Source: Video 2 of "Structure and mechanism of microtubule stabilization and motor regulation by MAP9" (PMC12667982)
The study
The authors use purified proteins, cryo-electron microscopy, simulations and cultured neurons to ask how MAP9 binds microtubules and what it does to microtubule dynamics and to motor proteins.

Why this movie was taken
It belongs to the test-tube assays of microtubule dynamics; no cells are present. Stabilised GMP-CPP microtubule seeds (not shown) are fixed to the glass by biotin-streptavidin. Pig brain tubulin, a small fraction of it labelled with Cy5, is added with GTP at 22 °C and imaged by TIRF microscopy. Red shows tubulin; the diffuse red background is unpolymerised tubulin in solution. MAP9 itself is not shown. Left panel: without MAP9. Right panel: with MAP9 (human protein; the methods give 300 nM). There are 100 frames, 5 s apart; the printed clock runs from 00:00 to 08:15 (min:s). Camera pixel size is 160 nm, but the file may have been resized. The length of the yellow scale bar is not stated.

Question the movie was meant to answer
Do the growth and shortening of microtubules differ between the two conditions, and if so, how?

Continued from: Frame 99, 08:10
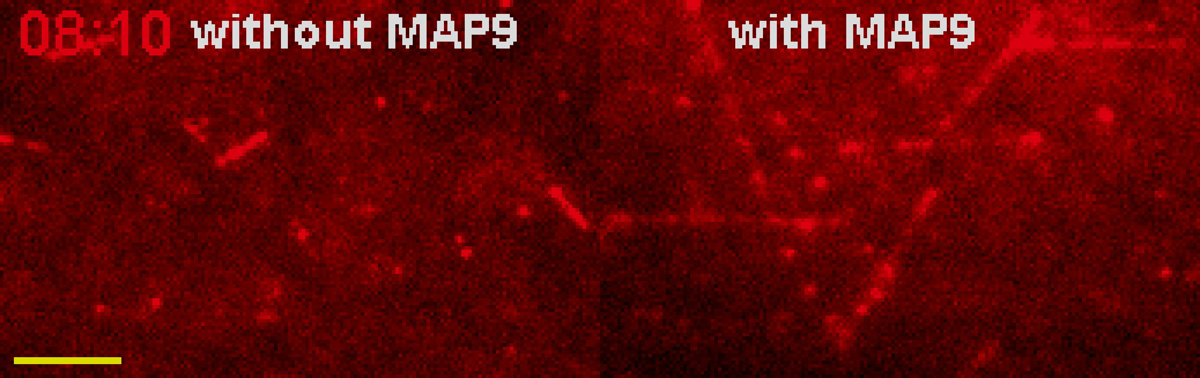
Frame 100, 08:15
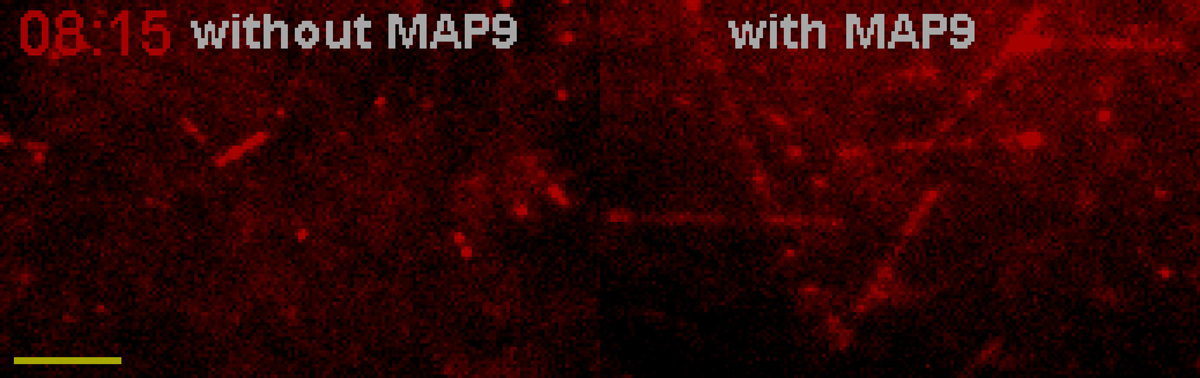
Without MAP9, the right-edge rod has probably just entered catastrophe. It kept its full length through 08:10, but by 08:15 its lower half is gone, about a quarter of the scale bar in 5 s, while its upper part stays in place. The loss is at the end that had been adding tubulin, as expected if that cap failed and GDP protofilaments peeled back toward the seed. The whole image is dimmer, labels included, but the remaining stub still stands out, so dimming alone does not explain the loss. Tilting of the lower half is possible, and as the last frame it leaves further shortening or rescue unseen. The oblique stub keeps its length, and the spot at the central microtubule's base is still there.

With MAP9, the upper central microtubule is traceable again across its gaps, making severing unlikely, and the other main polymers persist. The final tally without MAP9 is three probable catastrophes, two of them complete, with one clear regrowth from a former start site. With MAP9 it is one brief shortening that recovered. Together with leading ends that advanced about twice as fast, this supports MAP9 speeding net assembly and helping ends survive, though few microtubules were sampled.

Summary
GTP-tubulin adds to the ends of stabilised seeds. A GTP-rich cap holds the strained GDP lattice together, and losing the cap lets the polymer peel apart. At 00:00 both reactions showed only free tubulin and spots; by 01:05 both had polymerised, so MAP9 is not needed for assembly.

Without MAP9, leading ends advanced at about 0.09–0.15 scale bars per minute and microtubules stayed under one bar long. Three probable catastrophes followed: the first oblique microtubule between 02:25 and 02:30 (detachment is possible), the central one at 06:00–06:15 (the clearest), and the right-edge one at 08:15 (last frame only). The oblique stub was a separate microtubule that had started at about 01:40. From about 06:00 the first oblique one regrew from its original site, and from about 07:50 a spot returned at the central one's base.

With MAP9, leading ends usually advanced at about 0.2–0.28 bars per minute for minutes. Some stalled after about 06:30, while the lower oblique one kept growing. By 08:15 the lower horizontal one spanned about two bars. None was lost. The lower oblique one shortened by about a sixth of a bar at 05:00, paused and regrew by 06:00, a probable short catastrophe with rescue. Other gaps came and went, probably through tilt or sparse labelling.

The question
The movie answers partly. Growth differs: leading ends advance roughly twice as fast with MAP9, clearly between 03:10 and 06:25, so microtubules become longer. Their number differs little once late starters without MAP9 are counted. Faster dimer addition and slower tip loss are not separated. Sustained shortening probably becomes rarer: three probable catastrophes without MAP9 in about 30 microtubule-minutes, against one brief, recovered shortening in about 50 with it. These counts are too small to settle frequency, and one event cannot establish rescue or shortening speed. Another microtubule-binding protein, p150Glued, both speeds growth and suppresses catastrophe in a similar assay [PMC3712912], so a combined effect is plausible. Each condition is one field, with hidden seeds and uneven background.

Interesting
First, growth is mainly one-ended in both reactions, so the asymmetry is probably ordinary polarity rather than a MAP9 effect. What MAP9 changes is the speed of the leading end. Polarity-marked seeds and a MAP9 titration, with each end measured, would test whether minus ends respond.

Second, bright patches along the MAP9 microtubules stay in place while the tips move on (lower horizontal, 01:05 onward). Tubulin therefore enters at tips, and no sliding is seen. These shafts are dimmer than the short rods without MAP9, but about as dim as the central one, so a labelling difference is uncertain. Label-free interference reflection imaging would check this.

Third, without MAP9 the first oblique microtubule was lost and, about three and a half minutes later, regrew along the same line. The seed probably survived, supporting catastrophe over detachment. Showing the seed channel would decide, and would reveal whether MAP9 shortens such waiting times.

